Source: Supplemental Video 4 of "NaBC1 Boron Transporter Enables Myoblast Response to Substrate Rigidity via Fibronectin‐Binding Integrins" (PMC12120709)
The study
The authors grow mouse C2C12 myoblasts on polyacrylamide hydrogels of three stiffnesses (soft 0.5 kPa, medium 9 kPa, rigid 35 kPa) coated with an adhesion protein (fibronectin or laminin-111). They add soluble boron (0, 0.59 or 1.47 mM), which acts on the boron transporter NaBC1, and test how the cells respond mechanically.

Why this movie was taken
It belongs to a set of nine live recordings used to measure actin flow. Cells were transfected with LifeAct-GFP, which labels filamentous actin (shown in grey), and left to adhere for 24 h. Single-panel confocal imaging, 40x oil objective, one frame every 2 s for about 4 min; the printed clock runs from 00m00s to 03m58s. Scale bar 20 µm. The authors measured flow at the cell edge from kymographs. The caption does not give the stiffness, coating or boron dose; the set is probably the fibronectin series, but which condition this is remains unsure.

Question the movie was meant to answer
How does the labelled actin move in this cell over four minutes, particularly at its edges, and how fast?

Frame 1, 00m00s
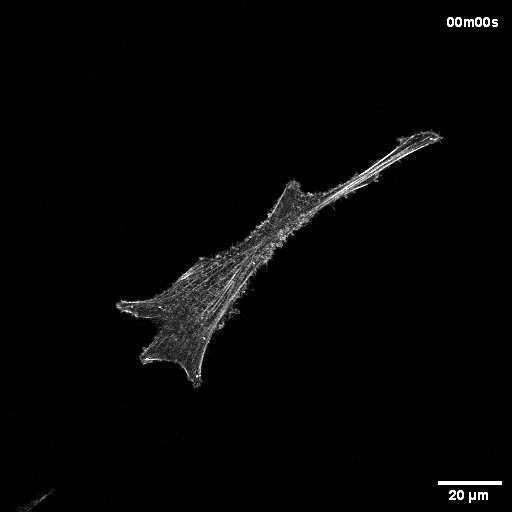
This C2C12 myoblast, a muscle precursor, pulls on its gel through actin, and LifeAct-GFP marks the filaments. In adherent cells generally, actin polymerises against the membrane at the edge while myosin II and membrane resistance drive the network rearward. Integrins bound to the matrix, linked to actin by talin and vinculin, act as a clutch: when engaged, they slow this retrograde flow and pass force to the substrate. The experiment asks how stiffness, ligand and boron acting on NaBC1 change that coupling, reading edge flow as the output. A single frame cannot give a speed.

The cell is already spread and polarised, about 110 µm from tip to tip. Stress fibres run along its long axis, fanning out in the broad end and gathering into tight bundles in the long, narrow process opposite. The broad end is held at several pointed corners, and actin cables line the inward-curving edges between them, the shape expected when a contractile cortex is pinned at discrete adhesions. Adhesions themselves are unlabelled, so those anchor sites are inferred. Short actin-rich projections, probably small filopodia or ruffles, stud the flanks and tips; no wide lamellipodium is evident. Which end leads is not yet clear, and the organised fibres alone do not identify the gel stiffness.

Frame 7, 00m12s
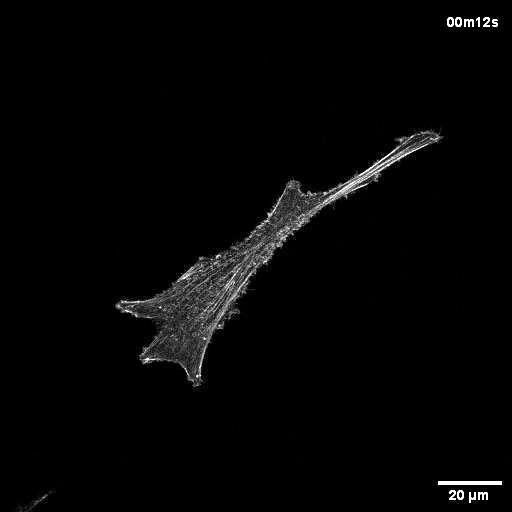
The myoblast holds its shape for these 12 s, so contraction and anchorage are close to balanced, while the tip of its long process puts out a thin projection. The pointed corners, the inward-curving cables between them and the stress fibres all keep their places, with no edge advancing or retracting by more than about half a micrometre. The bright actin spots near the lower corners also stay put, as expected if they sit at or near stable adhesions, although no adhesion marker confirms this.

The projection at the process tip is absent at the start and by 12 s reaches roughly 2 µm, too thin and straight for a ruffle. It is probably a filopodium, built by actin polymerising at its end, though one that tilted into focus would look similar. Elsewhere the short flank projections and the fine actin between the fibres vary no more than neighbouring frames flicker, so turnover there cannot be separated from noise.

A still edge does not mean still actin, because polymerisation can balance rearward flow. Flow of tens of nanometres per second would carry actin only a few tenths of a micrometre in this time.

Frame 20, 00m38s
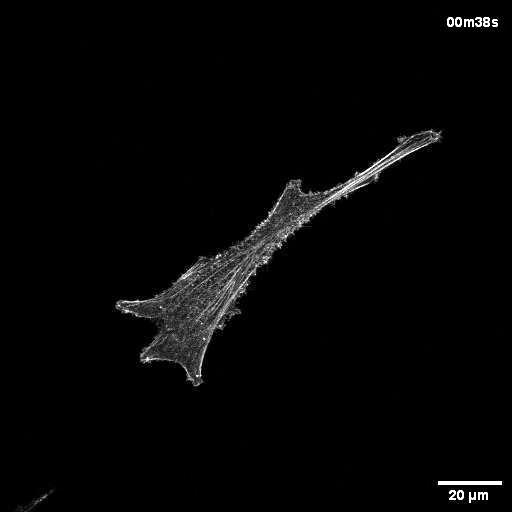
The myoblast keeps its tension balanced, and the visible remodelling is at its tips and on one flank. The stress fibres, the pinned corners and the inward-curving cables between them all hold their places over these 26 s, so no anchor has visibly slipped and contraction is not shortening the cell. The side corner near the base of the long process broadens its blunt actin-rich tip on the side facing the process, by a few tenths of a micrometre, and becomes flat-topped. This is probably local polymerisation, although a small ruffle tilting through the focal plane would look similar.

The thin projection at the tip of the long process does not last. It leans outward until about 00m28s and is only a stub by 00m38s, as expected of a filopodium that probes and withdraws. The actin-rich arm beside the broad end lengthens slightly meanwhile.

The bright actin spots near the lower corners shift by less than about 0.5 µm, which puts their drift below roughly 20 nm/s. That limit applies only to those spots. If they are coupled to adhesions, as their stillness suggests, the finer network beside them could still flow faster.

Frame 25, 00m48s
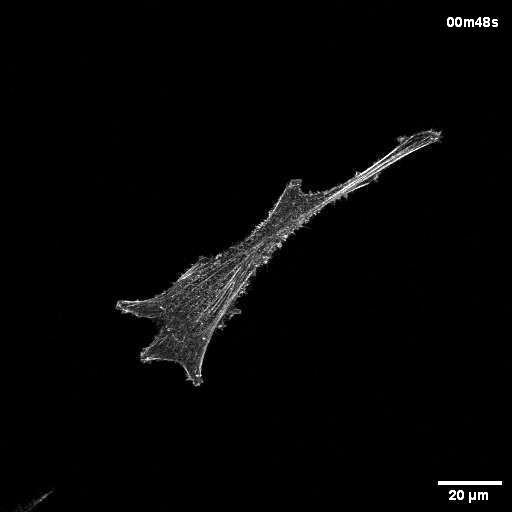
The myoblast still holds its tension in balance, while a small patch of fine actin inside the broad end becomes prominent. Its corners, edge cables and main stress fibres keep their places over these 10 s. The blunt side corner moves outward by only about 0.2 µm, so the earlier broadening there has not grown into a sustained protrusion.

The patch lies between the bases of the two left-hand corners. Short, curved actin segments and dots there have sharpened gradually since the start, and stand out most strongly from about 44 s. The stress fibres of the waist and long process do not change in contrast at the same time, so local actin assembly fits better than a focus shift of the whole cell. It could be a small dorsal ruffle or actin around internal membranes; LifeAct cannot tell these apart, and movement of that patch alone through the focal plane remains possible.

These segments show no consistent travel inward. At 20 nm/s, flow would cover only 0.2 µm here, so slow edge flow remains unresolved in so short a time.

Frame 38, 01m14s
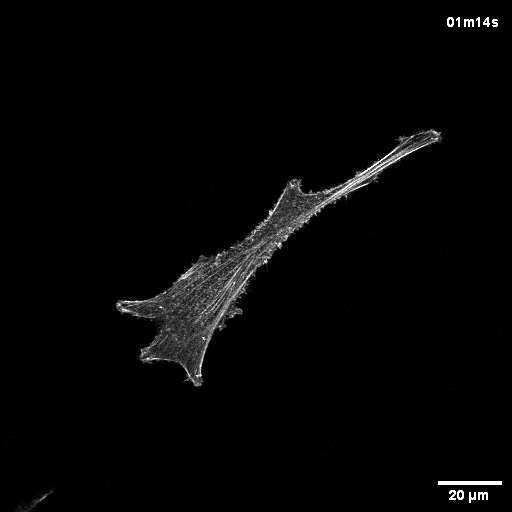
The myoblast keeps its anchors and tension in balance, while the actin patch inside the broad end proves short-lived. The curved segments between the bases of the two left-hand corners stay distinct until about 01m04s, then lose much of their contrast within a few seconds and are only faint by 01m14s. They therefore stood out for about 20 s. The neighbouring stress fibres do not change with them, so local actin disassembly is likelier than a change of focus.

The side corner near the process gains no ground. Its flat actin-rich cap becomes more uneven and slightly narrower, probably from local turnover at a fixed anchor. The projection on the opposite flank of the broad end thickens from an arm into a fuller tuft without carrying the edge with it. At the lowest corner, fine strands begin to reach toward the other lower corner, probably new filopodia.

The bright spot beside the lower edge cable moves less than about 0.4 µm in 26 s, limiting its drift to roughly 15 nm/s. This does not set the speed of the unresolved network at the edge.

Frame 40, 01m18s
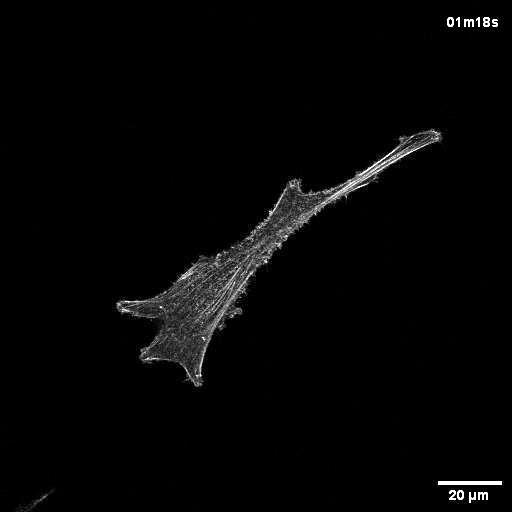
The myoblast's contractile balance is unchanged over these 4 s. Its corners, inward-curving edge cables and flank projections keep their places, and the bright spots near the lower corners stay put, so there is no sign of an anchor slipping or an edge protruding.

The whole cell looks about 3% dimmer at 01m18s, with the broad end, waist and long process fading together and no structure losing contrast relative to another. A uniform dip of this kind is a fluctuation in imaging and reports no assembly or loss of actin. The patch of segments between the two left-hand corner bases stays faint, as it was at the start of this interval.

Flow at 20 nm/s would carry actin only 0.08 µm here, far too little to see, so this interval cannot test edge flow.

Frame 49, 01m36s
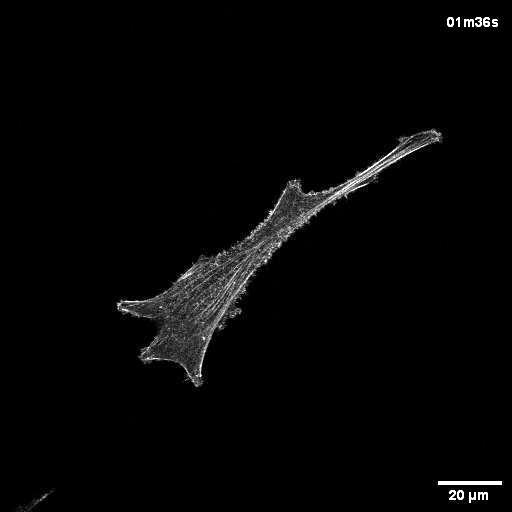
The myoblast stays anchored and under steady tension for these 18 s. Its corners, the inward-curving edge cables and both ends of the long process keep their positions to within about 0.3 µm, so neither protrusion nor retraction is gaining ground.

The stress fibres through the waist neither shift nor change in contrast, so the contractile bundles are being held rather than rebuilt. The remains of the actin patch between the bases of the two left-hand corners fade further into the surrounding mesh, completing its disassembly. The tuft beside the broad end stays attached in the same place and looks more looped. At the lowest corner, the fine strands facing the other lower corner persist, while the cables still meet at the same point.

The bright spot beside the lower edge cable moves no more than about 0.3 µm, again limiting its drift to roughly 20 nm/s. Flow in the finer network at the edge remains unresolved.

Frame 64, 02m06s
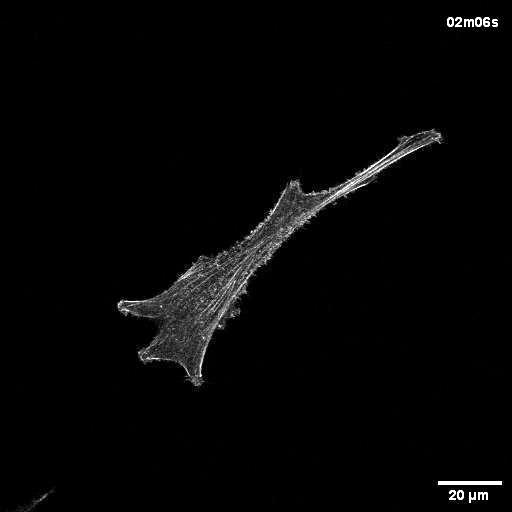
The myoblast keeps its load-bearing frame for another 30 s, while actin at its corner tips rearranges more strongly. The inward-curving cables and main stress fibres hold their courses. At the upper left corner, actin condenses into a bright rim across the tip, which sits slightly further in by the end. At the other lower corner, a small fin bulges outward by about 1 µm on the flank just behind the tip. Both are probably local bursts of polymerisation and remodelling, with the anchors behind them still in place.

At the lowest corner, the fine projections change from a downward-pointing cluster to a sideways spread on both sides, and the inner of the two bright actin spots there begins to fade. The tuft beside the broad end becomes slightly smaller and dimmer. These changes fit filopodial or ruffle turnover, although projections tilting out of the optical section would look similar.

The bright spot beside the lower edge cable dims a little in place. Inward motion of an actin rim at a tip is not by itself retrograde flow, because the edge shifts with it.

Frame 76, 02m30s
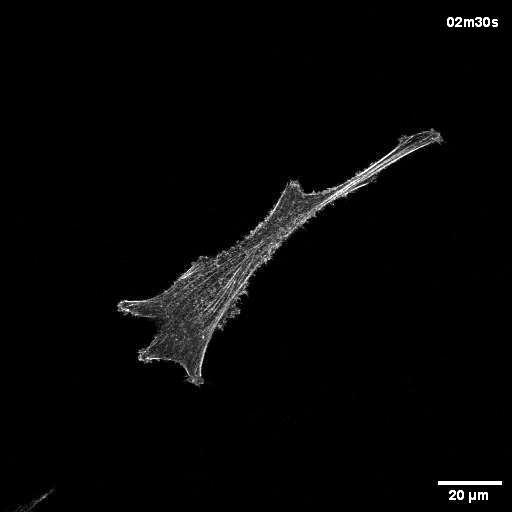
The myoblast stays under balanced tension, with its anchors intact and only fine actin at its margins rearranging. Over these 24 s the cables and stress fibres keep their courses. The other lower corner edges outward by about 0.4 µm with a bright actin rim at its tip, while the upper left corner draws in by about 0.2 µm, so the tips act independently rather than following one contraction of the whole cell.

At the lowest corner, the sideways spread of fine projections draws into a more compact cap without pulling the corner inward, and the inner bright actin spot fades to the level of its surroundings. A long-lasting dot at the base of the upper left corner also loses much of its contrast. Both losses probably reflect disassembly of stable actin spots, though they may have left the optical section. The cable joining the two lower corners, smooth until recently, carries one or two short spikes.

The bright spot beside the lower edge cable is distinct again and within about 0.3 µm of its earlier place, limiting its drift to roughly 15 nm/s. That suits actin held by an adhesion or cable.

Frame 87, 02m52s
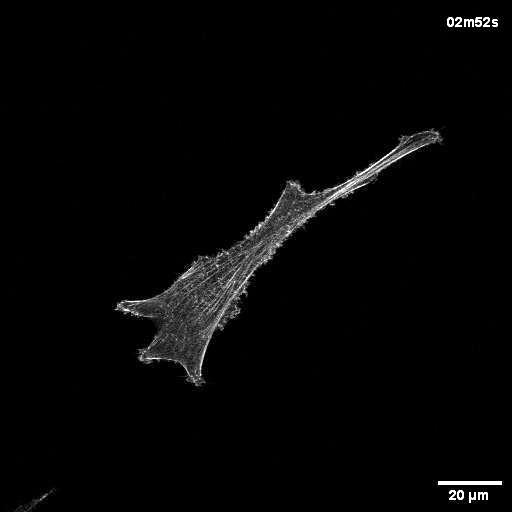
The myoblast keeps its load-bearing actin in place for another 22 s, with remodelling confined to fine projections and corner tips. The stress fibres and inward-curving cables keep their courses, so neither contraction nor anchor slippage is changing the cell's shape.

The upper left corner becomes more ragged, with thin projections reaching under a micrometre beyond its earlier rounded outline. The side corner changes too: its blunt cap tilts, the shoulder away from the long process pushing out by nearly a micrometre. The compact cap at the lowest corner loosens into smaller dots and strands around the same point. Several short spikes now stand along the cable joining the two lower corners, and a faint thin projection appears at the tip of the long process. The cables behind these projections do not follow, so this is probably scattered filopodial growth on holding anchors rather than advance of any corner.

The bright spot beside the lower edge cable stays nearly in place until about 02m44s, then becomes indistinct. It may be disassembling or leaving focus; it dimmed and returned before.

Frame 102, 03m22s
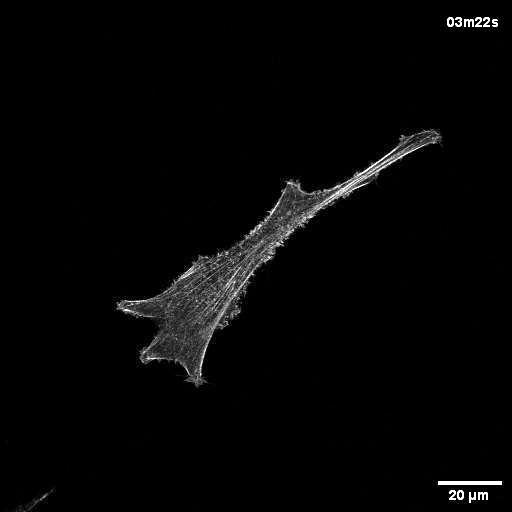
The myoblast still carries steady tension through fixed anchors, while the fine actin at its margins keeps changing form. Over these 30 s the stress fibres, inward-curving cables and corner bases hold their places to within about half a micrometre.

The lowest corner's loose dots and strands give way to a star of thin spikes, several pointing sideways, with a faint longer strand visible from about 03m16s, while the cables still meet at the same point. The side corner throws out a thin spike of one to two micrometres from the end of its straight cable, and its tip grows brighter. Beside the broad end, the lower part of the tuft enlarges by about half and curls into a loop, as a ruffle folding over would. All are probably local actin assembly, though a focus change could reveal spikes already there. The two left-hand corners go the other way, losing some of their ragged fringe and becoming more compact.

Because the sites change independently, local actin regulation seems likelier than a whole-cell contraction. None of these changes is a measure of flow behind the edge.

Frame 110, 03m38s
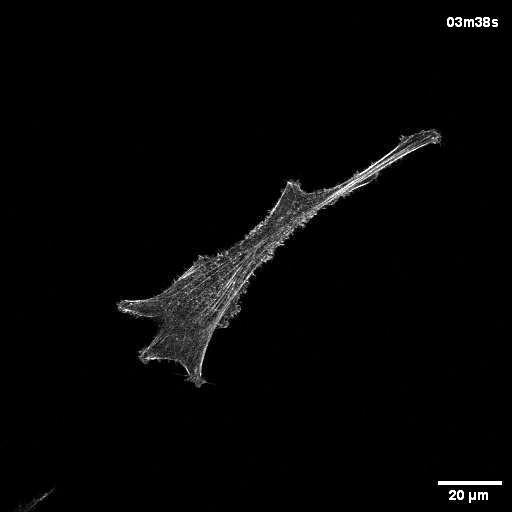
The myoblast keeps its anchors loaded while the lowest corner again rebuilds its fine projections. Over these 16 s the stress fibres, inward-curving cables and corner bases hold to within about half a micrometre, so contraction and adhesion remain balanced.

At the lowest corner, the star of short spikes gives way to a more compact cap, while thin strands on both sides, barely visible at the start, become clearer and reach roughly 2 µm beyond the spikes. They may be filopodia. Growing that far in 16 s would be faster than the 0.25 to 1 µm per minute quoted elsewhere for filopodia (PMC2992051), so existing strands filling with actin or swinging into the optical section are likelier. Because the corner has not pulled back, fresh retraction fibres are the weaker explanation.

At the side corner the spike shortens while actin condenses into a bright cap at the end of the straight cable, perhaps reinforcing that anchor. The loop in the tuft beside the broad end persists and changes outline. Projection length is not retrograde flow, so actin speed behind the edge remains unmeasured here.

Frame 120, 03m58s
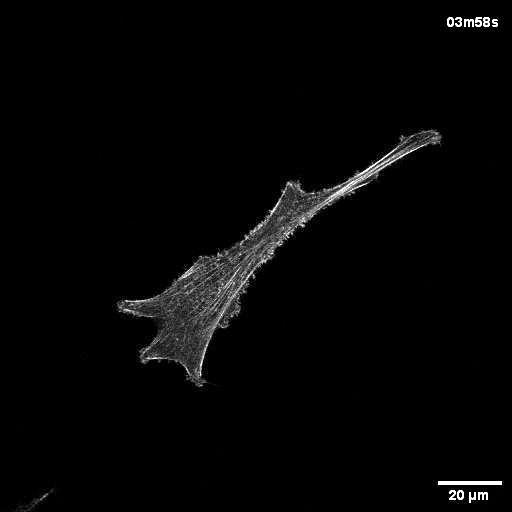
The myoblast ends the recording still anchored at its corners, with contraction and adhesion balanced. Over these 20 s the stress fibres and inward-curving cables keep their courses, and the corner bases move by no more than about half a micrometre, so net edge displacement stays below roughly 25 nm/s.

At the lowest corner, the faint strand facing the other lower corner is lost, while the one on the opposite side persists and by the end reaches roughly 5 µm, the longest projection there so far. One filopodium has probably retracted or swung out of the optical section while the other is sustained. The cap between them becomes more ragged, and the loop in the tuft beside the broad end remains.

Across the four minutes this cell shows a stable load-bearing actin frame, its edge cables drifting by less than about 0.1 µm once a slow drift shared with a neighbouring cell is removed, with restless fine projections at its margins. That fits well-engaged adhesions, but actin in a tensed cable can stay put while a finer network flows past it, so the frame's stillness does not prove slow retrograde flow, nor does it identify the stiffness or boron dose.

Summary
This myoblast holds its shape by balancing actomyosin tension against anchorage to the gel. Stress fibres run its length, and actin cables line the inward-curving edges between pointed corners. Adhesions presumably hold those corners, but neither they nor myosin is labelled.

From 00m00s to 03m58s this frame persists. After a slow drift of about 0.3 µm shared with a neighbouring cell is removed, the edge cables move less than about 0.1 µm. Corner tips move more, by up to about 1 to 1.5 µm, each on its own schedule: the side corner's tip broadens by 00m48s and later tilts and sharpens, the other lower corner pushes out until about 02m30s and then draws back, and the upper left corner draws in. Fine projections are restless. The tip of the long process extends a thin projection before 00m28s and again near 02m52s. The lowest corner passes from a sideways spread (02m06s) to a cap (02m30s), spikes (03m22s) and strands, one of which is longest at 03m58s. A patch of fine actin inside the broad end brightens gradually, stands out from 00m44s to 01m04s and fades, while nearby stress fibres keep their contrast. The cell thus renews local actin without giving up its load-bearing geometry.

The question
The movie answers this partly. The load-bearing actin hardly moves: the edge cables drift at under roughly 0.5 nm/s, and the waist fibres and inner mesh show no coherent motion above about 3 nm/s, although fast turnover of the mesh could hide some flow. At the corner tips, kymographs do contain bright actin slanting inward over about 1 µm, at roughly 7 to 25 nm/s: along the flank of the other lower corner (00m20s to 01m10s and 01m50s to 02m50s) and, more slowly, as a rim at the upper left corner. That overlaps the 10 to 50 nm/s reported for actin flowing over adhesions in frog XTC cells (PMC10733299). But these features partly move with the tip's own outline, and matching small areas at the same tips gives no consistent inward direction, so they are candidates for retrograde flow, not a measured speed. The movie alone cannot identify stiffness, coating or boron dose. The cells in Videos 1 to 3 of the same set are rounded and barely spread, whereas those in Videos 5 and 7 are spread like this one, so this cell is probably not on the softest gel; that is a guess from the ordering.

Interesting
1. The cable joining the two lower corners is smooth at first but carries several short spikes from about 02m30s, while keeping its curve. A tensed cable therefore does not rule out protrusion along it. The spikes are clear; why they appear late is a guess. Severing the cable by laser and counting new projections would test whether tension restrains them.

2. The tuft beside the broad end grows during the first 75 s, and its lower part about doubles in area after 02m50s, curling into a loop by 03m22s. It could be a ruffle that folds over and takes up fluid (macropinocytosis), or a cluster of filopodia. Confidence is low. Fluorescent dextran, a membrane marker and z-stacks would distinguish them.

3. The lowest corner changes its projections while its base holds, and its inner bright actin spot fades between 01m50s and 02m30s as the sideways spikes spread. One anchor may both bear load and organise actin assembly. Confidence is moderate for turnover and low for the link. Imaging paxillin or vinculin with LifeAct, alongside traction microscopy, then inhibiting formins or Arp2/3, would test it.

